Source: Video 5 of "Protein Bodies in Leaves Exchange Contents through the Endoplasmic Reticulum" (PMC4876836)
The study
The authors make Nicotiana benthamiana leaves transiently produce fluorescent proteins fused to one of three tags (Zera, ELP or HFBI). Such fusions accumulate in protein bodies, which leaves do not naturally have. They compare the three kinds: how they form, what they contain and how they behave in living cells.

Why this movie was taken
It is the negative control for a test of Latrunculin-B, a drug that blocks actin polymerization. The leaf was treated with DMSO, the drug's solvent (caption: "25 μM DMSO solution"), and imaged 4 days after infiltration. The methods say the cells imaged are lower-side (abaxial) leaf epidermis. Green is Zera-GFP, which marks the protein bodies; no other marker is named. Single panel, confocal time-lapse. The printed clock runs from 0 to about 25 min; a coloured time bar sits above it. Scale bar 10 µm. In the last frame the image fills only a strip at the bottom and the rest is black; the paper does not explain this.

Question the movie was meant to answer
What do Zera-GFP protein bodies do over time in a leaf cell without the actin drug?

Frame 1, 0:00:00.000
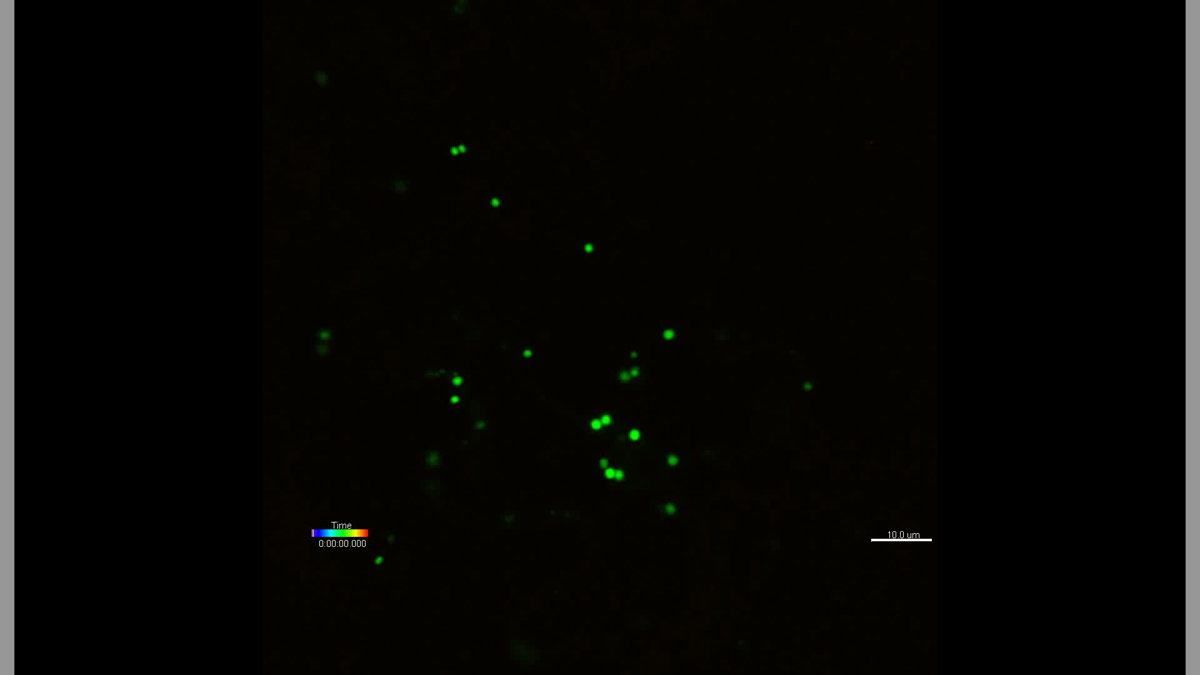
These lower epidermal cells have been made to build an organelle that leaves normally lack. Zera is the proline-rich N-terminal domain of maize γ-zein, a seed storage protein. From other work, Zera fusions enter the endoplasmic reticulum (ER), cross-link through disulfide bonds and self-assemble, so they pack into dense bodies wrapped in ER membrane instead of being secreted. A large vacuole presses the cytoplasm of such cells into a thin layer and a few strands, where myosins walking on actin filaments drive organelle movement and ER streaming. The wider experiment asks whether protein bodies depend on that actin; this leaf received only DMSO, so its actin should still be working.

Four days after infiltration, Zera-GFP is already concentrated in a couple of dozen compact, round bodies, roughly 1–2 µm across, with very little signal between them, so most visible fusion protein is packaged. Some bodies sit alone, while others touch in pairs or threes without having merged into one sphere. Dimmer, blurrier bodies probably lie out of the focal plane. The very faint signal that remains draws the curved lobes of an epidermal cell and strands that meet at a round haze about 10 µm wide, probably the nucleus with the ER around it; the brightest bodies crowd there. That signal may be Zera-GFP still in the ER, or weak autofluorescence. A single frame cannot yet show whether the bodies move.

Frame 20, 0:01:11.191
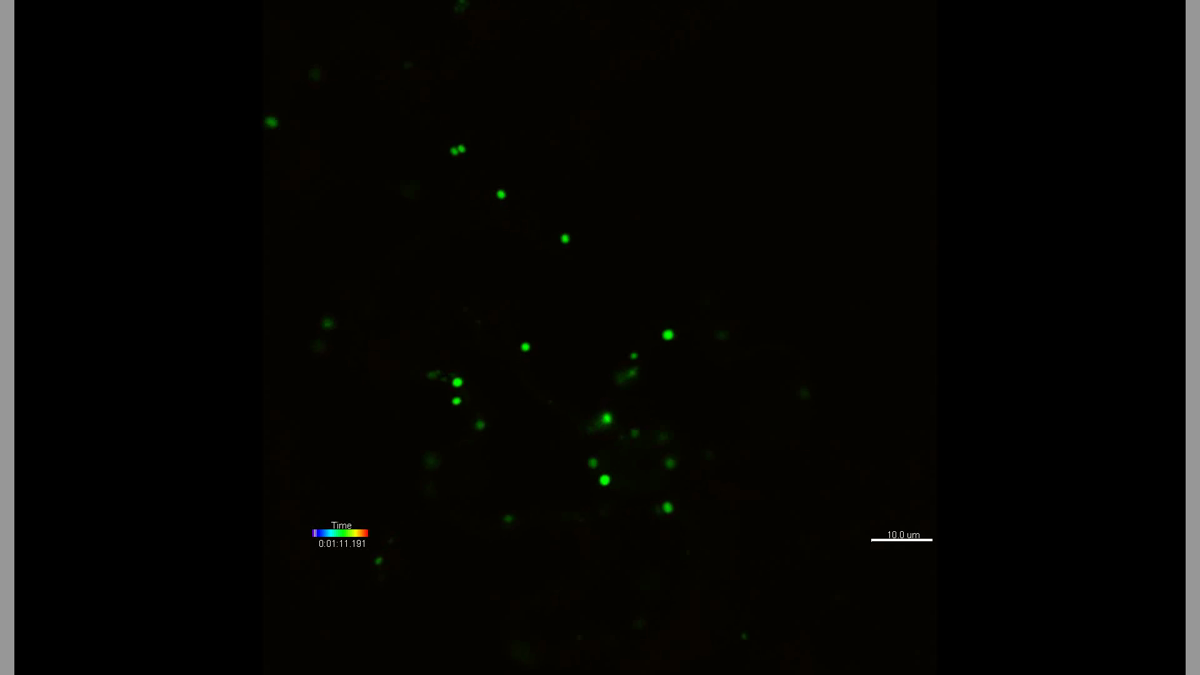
The protein bodies behave as separate passengers in living cytoplasm: some travel while others barely shift. One isolated body covers about 4 µm, moving slowly at first, fastest (roughly 0.1 µm/s) between about 23 and 48 s, then nearly stopping. A neighbour creeps less than 2 µm in a different direction, while the touching pair nearby stays put. Whole-leaf drift would carry them all together, so local forces must differ, probably intermittent myosin-driven pulling on ER or cytoplasm along actin, with the still bodies tethered or in quiet cytoplasm. Brownian jiggling alone fits the longer run poorly, but actin dependence is untested here.

In the crowded group, two touching bodies separate to about 3 µm after 48 s, so contact had not committed them to fuse. Several others there blur and dim, and a new body appears at the image edge; these probably crossed into or out of the focal plane or field, rather than dissolving or forming within a minute.

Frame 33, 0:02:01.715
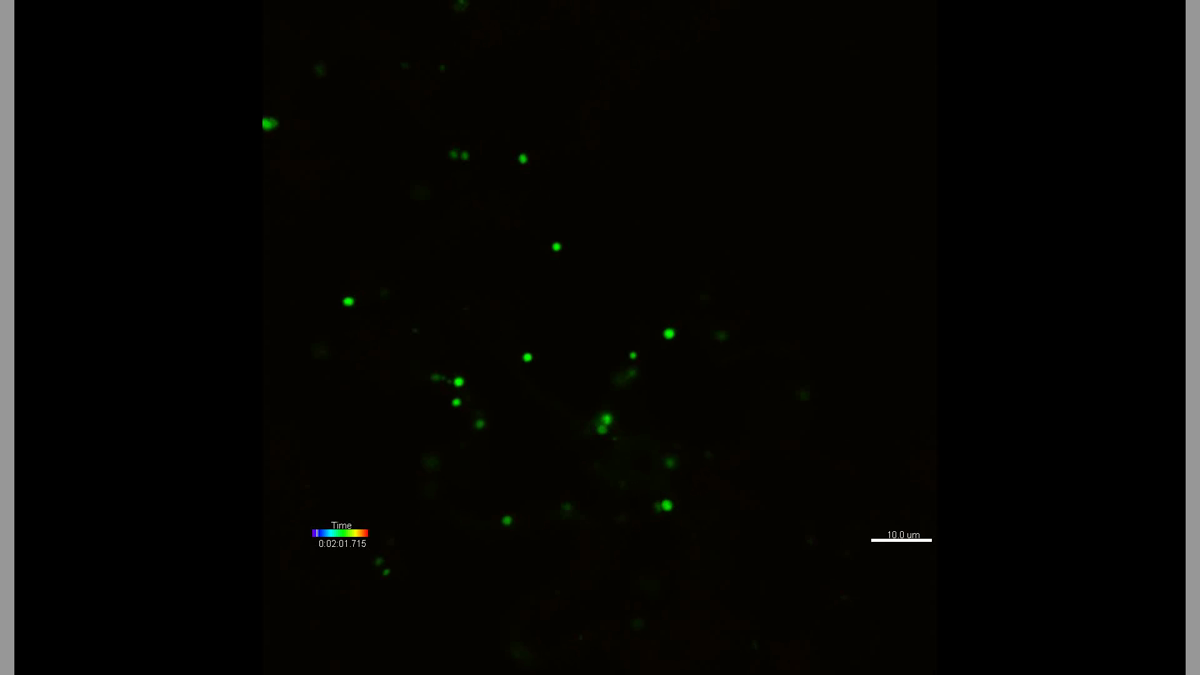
The protein bodies keep moving in a stop-and-go way, and quiet bodies stay quiet close to active ones. One isolated body hardly moves until about 1:20, then covers about 6 µm in one direction over the next 20 s or so, mostly in two quick steps near 0.5 µm/s with a pause of several seconds between them. This burst fits transient myosin-driven pulling on the ER or cytoplasm around it better than diffusion. Its average, near 0.3 µm/s, is slower than that of Golgi in tobacco leaf epidermis, which move at about 0.7–1 µm/s on average (PMC8514473), perhaps because of drag or ER tethering. Nearby isolated bodies shift only about 2 µm, and the close pair lower down stays in place, so whole-leaf drift cannot explain the run.

Bodies also seem to move in depth. A dim body sharpens and brightens as it moves about 4 µm, entering focus on the way, while a bright body in the crowded group fades. The upper touching pair dims and separates slightly, still unfused.

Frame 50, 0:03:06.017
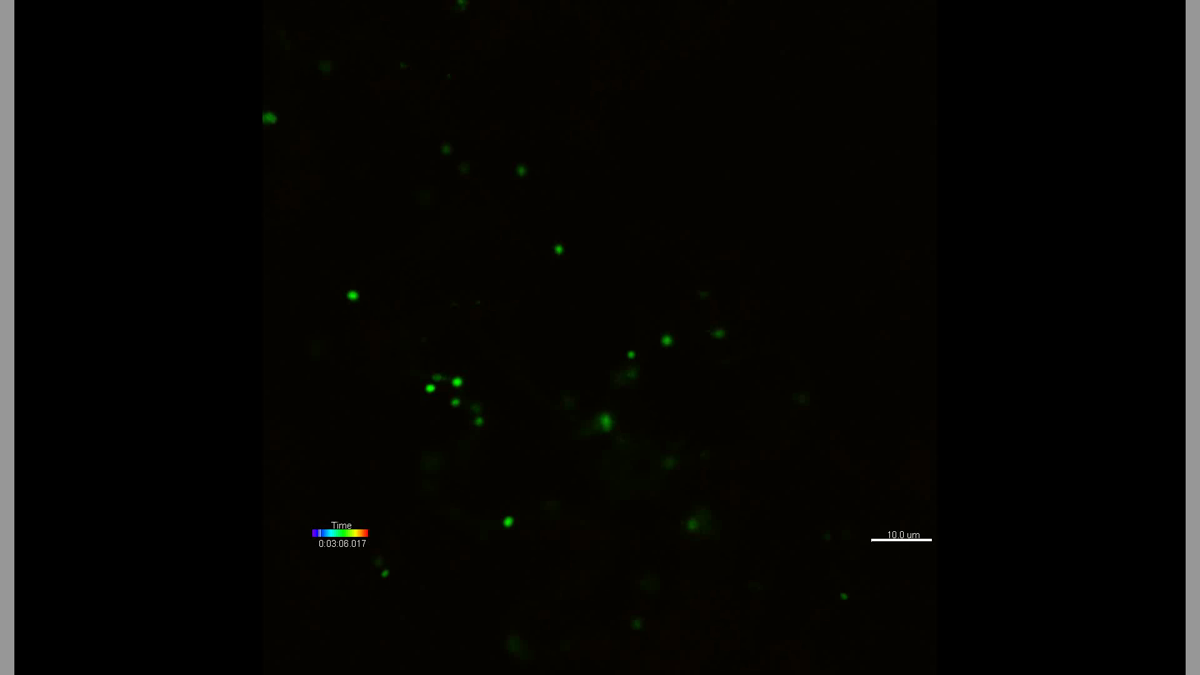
The protein bodies keep moving independently, and touching still looks like a reversible association rather than a step toward fusion. The upper pair dims and parts from about 2 to 4 µm. The pair below the crowded group behaves differently: its two members drift together for several micrometres, still touching, and blur as they go. From about 2:20 a third, faint body follows them, sharpens, and jumps nearly 3 µm between 2:32 and 2:36 (near 0.6 µm/s) until it meets the pair from behind. All three then continue the same way and blur by 3:06, as expected if one cytoplasmic strand or stretch of ER carries them out of the focal plane. The central touching pair softens into a single-looking shape, but two lobes are still discernible at 2:55, so defocus explains this better than fusion.

One isolated body fades while shifting about 6 µm in 30 s, probably carried along and in depth as the surrounding cytoplasm moves. Another appears beside a stationary cluster between 2:32 and 2:43 and stays, too abruptly for new assembly. It probably entered the focal plane and stopped, perhaps tethered on ER or held in quiet cytoplasm.

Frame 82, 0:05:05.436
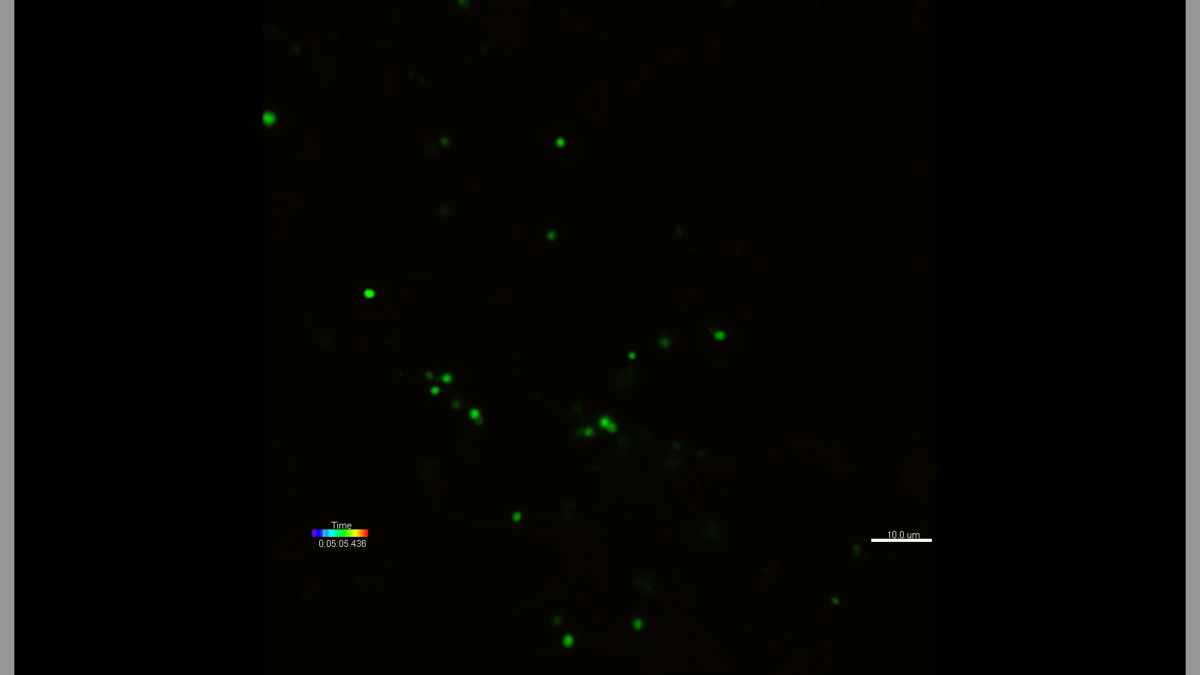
The protein bodies are still carried independently, by two kinds of movement. An isolated body near the bottom of the field comes into focus by about 3:24, shifts little until about 3:47, then moves about 6 µm by 4:06 (roughly 0.3 µm/s), dim on the way, and stays near there. Another, in the upper part, creeps mostly one way, gaining about 8 µm over two minutes (under 0.1 µm/s). The first fits a brief myosin-driven pull, the second probably slow drift of the ER or cytoplasm around it. Several neighbours move less than 3 µm, so local forces still dominate.

The central touching pair, at the edge of the probable nucleus, shows two separate lobes again by 4:47, with a third body close by, supporting defocus rather than fusion. In a separate chain of bodies about 20 µm from that pair, two draw together from about 4.5 to 3 µm after 4:24, and below them a bright body now touches a dimmer one. Contacts are made and loosened with no clear merging, as expected if each dense core keeps its own ER membrane.

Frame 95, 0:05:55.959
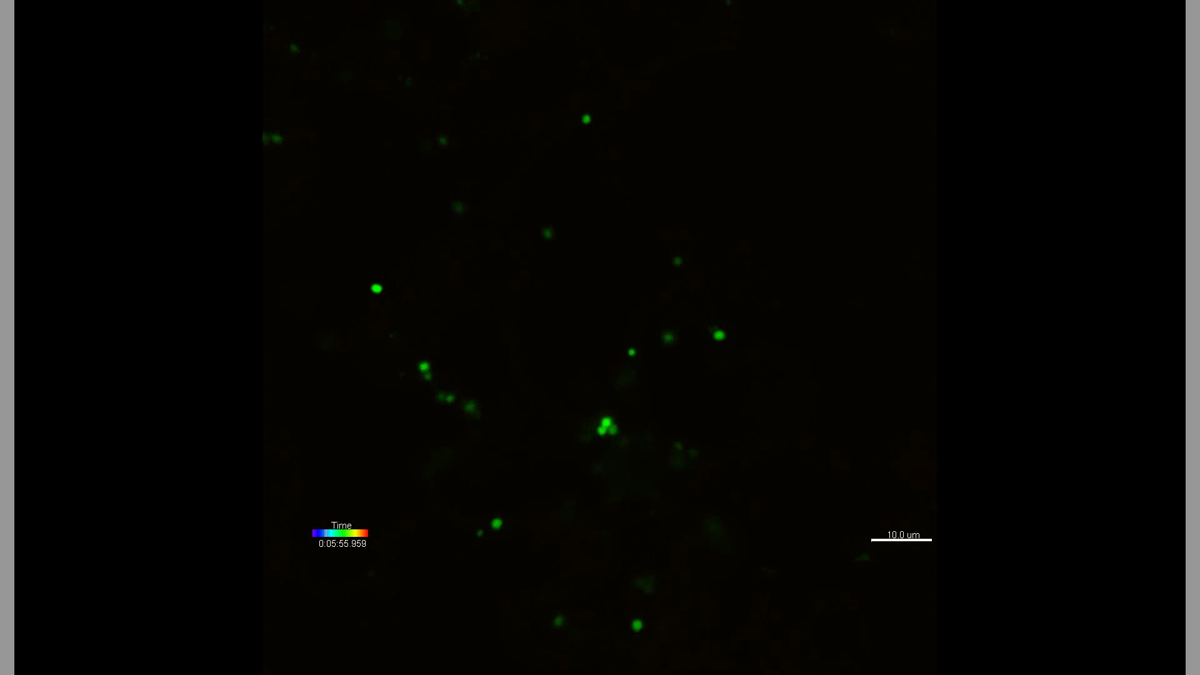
The protein bodies continue their stop-and-go travel, and contacts now tighten without merging. The isolated body in the upper part, earlier a steady creeper, sits still until about 5:28, then runs roughly 5 µm over 18 s, fastest in the first 5 s (near 0.6 µm/s), and slows almost to rest. The same cargo can therefore switch between drifting, pausing and running, as expected if motors pull intermittently on its ER or cytoplasm. Several bodies on the other side barely move.

From about 5:22, a third body closes on the central touching pair from about 3 µm to contact, but three lobes stay distinct. In the chain of bodies away from the nucleus, the members rearrange into a loose string, probably along a shared ER tubule or cytoplasmic strand, and two draw together from about 4 to under 2 µm. At the field edge, one apparent body resolves into two or three that dim; unstacking of overlapping bodies, or arrival from outside the field, is likelier than division.

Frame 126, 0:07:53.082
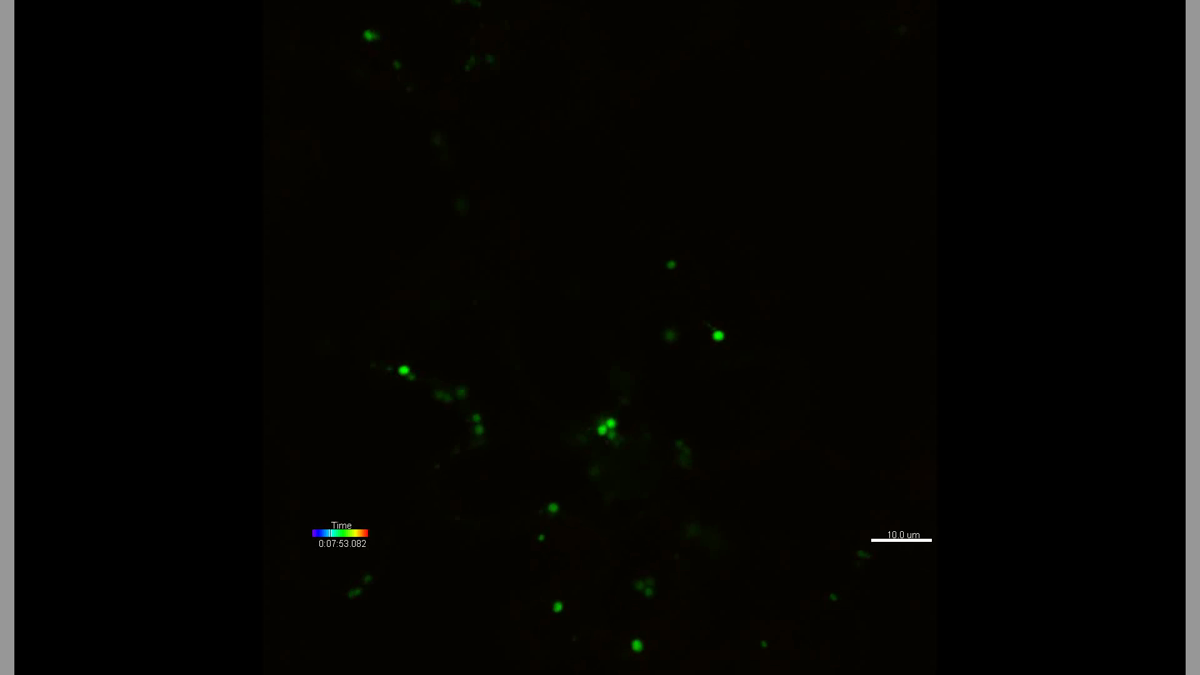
The cytoplasm still carries protein bodies locally rather than as one sheet. Near the bottom of the field, two bodies about 13 µm apart creep in opposite directions, one by about 3.3 µm and the other by about 2.5 µm, while the central trio stays in place. Such slow, opposed drift, below 0.1 µm/s, is probably movement of the surrounding ER or cytoplasm, and tissue drift cannot produce it.

Two bodies in turn use one curved path toward the end of the string. The first sharpens and follows it for about 5 µm between 6:07 and 6:49, then blurs; the second takes the same curve from about 6:56 to 7:19, near 0.2 µm/s, before blurring too. A repeated route fits a shared strand or actin track better than separate pushes. The string itself keeps its curved shape as members shift and brighten or dim.

The bright body below the trio travels about 7 µm while dimming, mostly between 6:26 and 6:55, then is lost. Two upper bodies vanish between 7:14 and 7:34 while others stay sharp, suggesting local movement in depth. One bright, stationary body shows a faint thread, possibly ER tethering it. The trio rearranges slightly but remains unfused.

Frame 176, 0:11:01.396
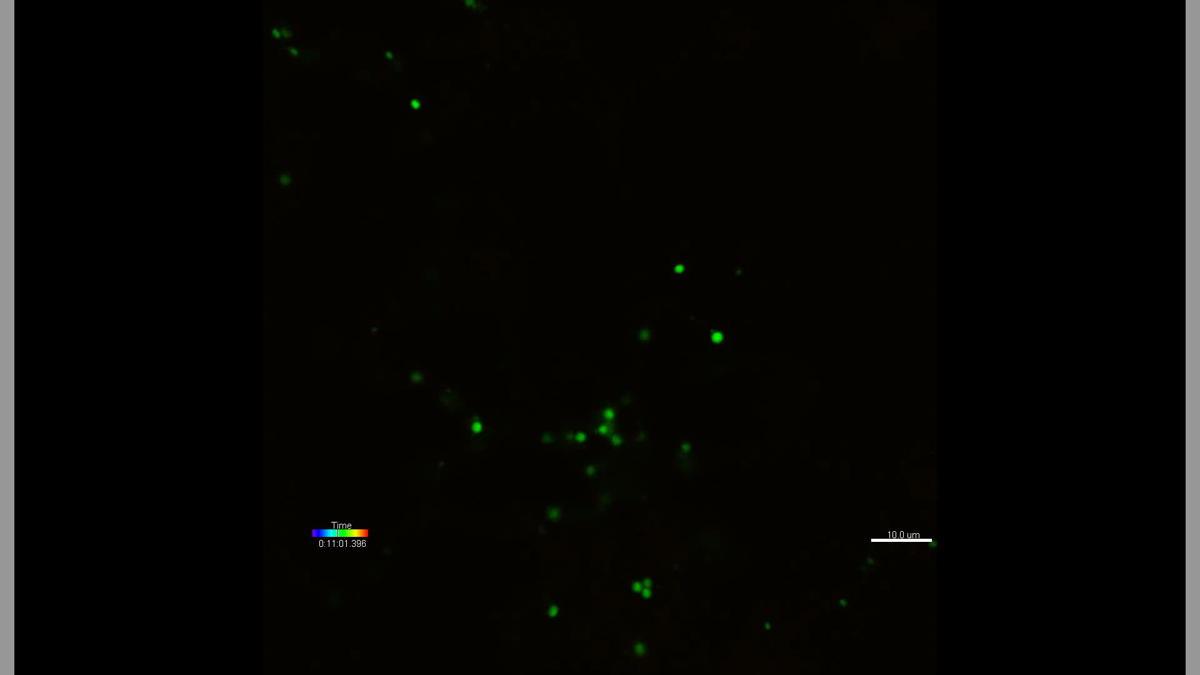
The cytoplasm breaks a touching pair and carries one member away on the longest run so far. At the end of the string, one body swings around its partner, then leaves it after about 10:31. It creeps near 0.2 µm/s until about 10:50, dimming, then speeds up to about 0.6 µm/s, and by 11:01 it is about 10 µm away, blurred but still moving straight toward the central trio. Faint signal already joined these two places before the run, so the body probably follows a cytoplasmic strand, pulled by myosin. Its partner stays put, with only a faint nub beside it, so contact again did not commit them to fuse.

Elsewhere movement is shorter. One blurred body beside the bright, stationary one holds nearly still until about 10:31, then moves about 3.5 µm by 11:01. Nearby, two small, faint bodies, both visible at 10:09 about 10 µm apart, go their own ways: one fades, and the other drifts about 7 µm by 11:01. The central trio opens from about 2 to nearly 3 µm spacing, while a triplet near the bottom sharpens into three distinct bodies. A body beside the central trio brightens in place from 9:27, indicating entry into focus rather than new assembly.

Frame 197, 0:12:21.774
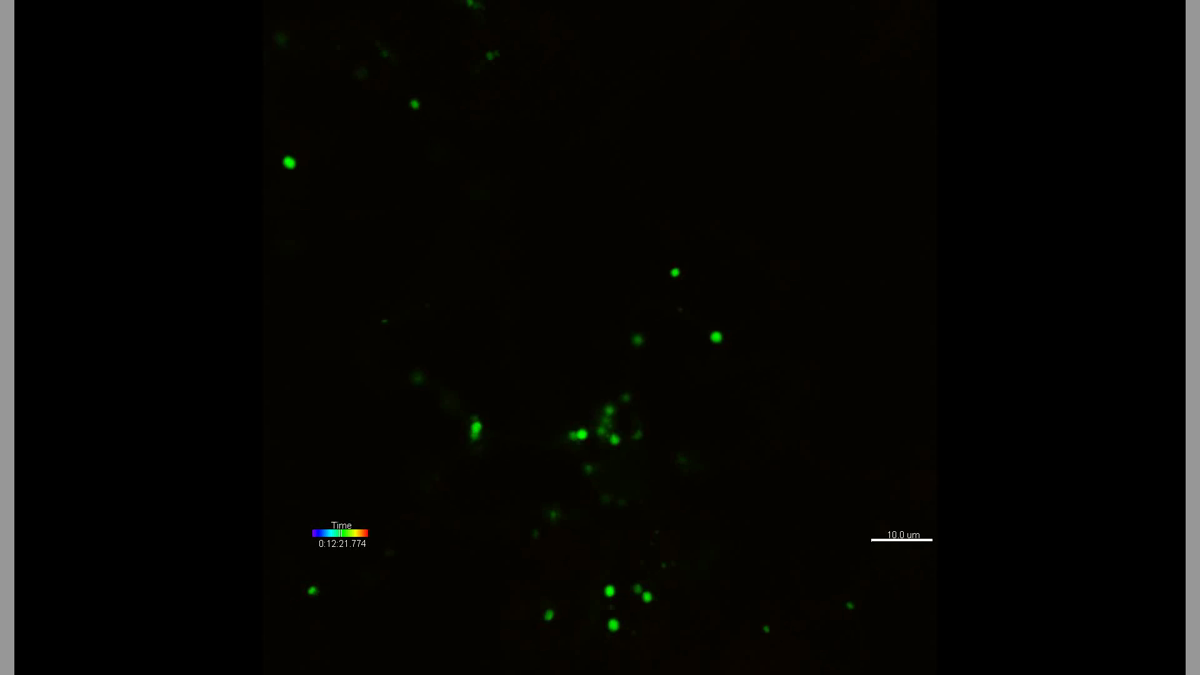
The cytoplasm starts a local stream through a resting cluster, pulling one body out of the triplet near the bottom. The triplet holds together until about 11:42; then one member departs and travels about 4.5 µm by 12:21 (near 0.1 µm/s), leaving the other two almost in place. A body below it moves roughly 6 µm, mostly over the same period and with a similar sideways heading. This shared timing suggests that both ride one moving patch of ER or cytoplasm, or neighbouring actin tracks, while the stay-behind pair is outside it or tethered. Contact, even when sustained, still does not commit bodies to fuse.

The runner that left the string completes its journey by 11:08, about 14 µm from its old partner, and sharpens as it meets the bodies beside the central trio; its mean speed is about 0.4 µm/s, and two lobes stay distinct there at 11:28. The strand thus moves bodies from one cluster to another within a minute. The partner left behind at the string's end elongates and shows two lobes by 12:21; another body emerging from overlap or entering focus is likelier than division. Elsewhere, a blurred body sharpens while moving about 3 µm, consistent with movement in depth.

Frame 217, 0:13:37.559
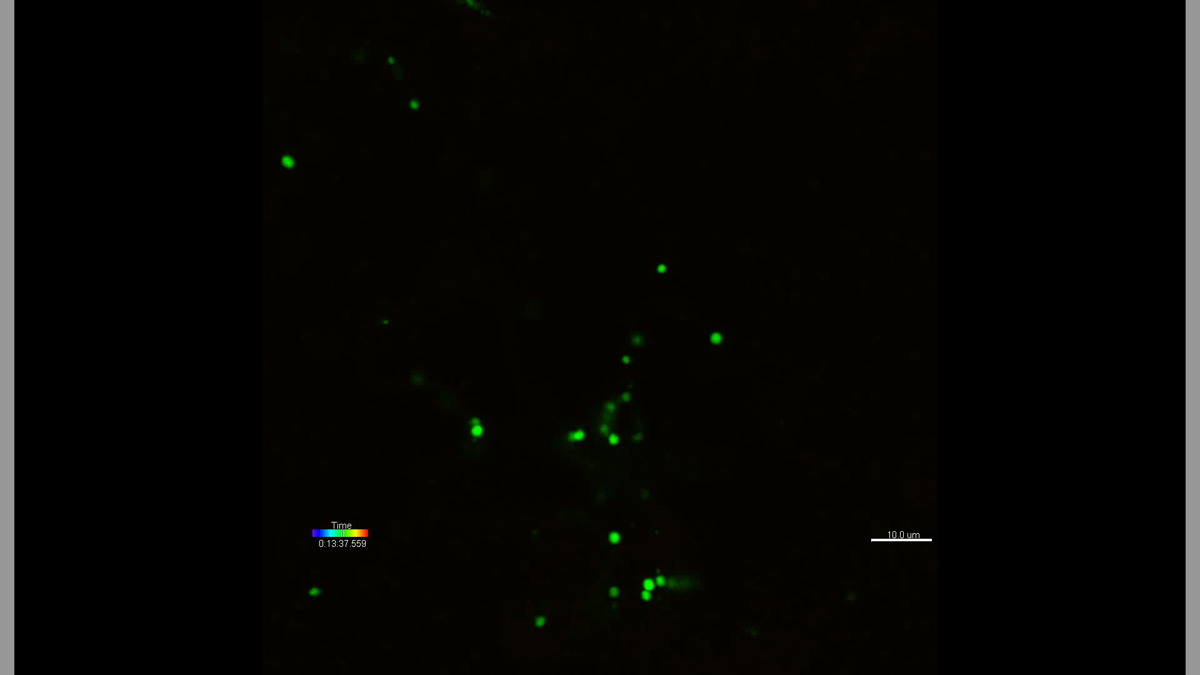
The moving patch of cytoplasm near the bottom now takes apart the pair it earlier left behind. The dimmer partner leaves after about 12:47, travels roughly 3.5 µm in 16 s (about 0.2 µm/s) and stops close to where the first departing body had paused, so any tether on it was temporary; its brighter partner stays put. The first body has meanwhile turned upward, covering about 9 µm by 13:37 (roughly 0.15 µm/s). The body below it takes a similar turn over about 7 µm, then dims and is lost. Shared routes followed by different fates suggest a common cytoplasmic strand or actin path with intermittent pulling.

Traffic also builds contacts: a bright body emerges from a blurred patch by 12:47 and drifts about 3 µm to touch the stay-behind body, with a smaller body trailing it. The faint tail behind them may be Zera-GFP in ER or bodies out of focus. All three bodies remain distinct. The string holds its curved arrangement, and the bright body at its end still shows two lobes, supporting a persistent pair there.

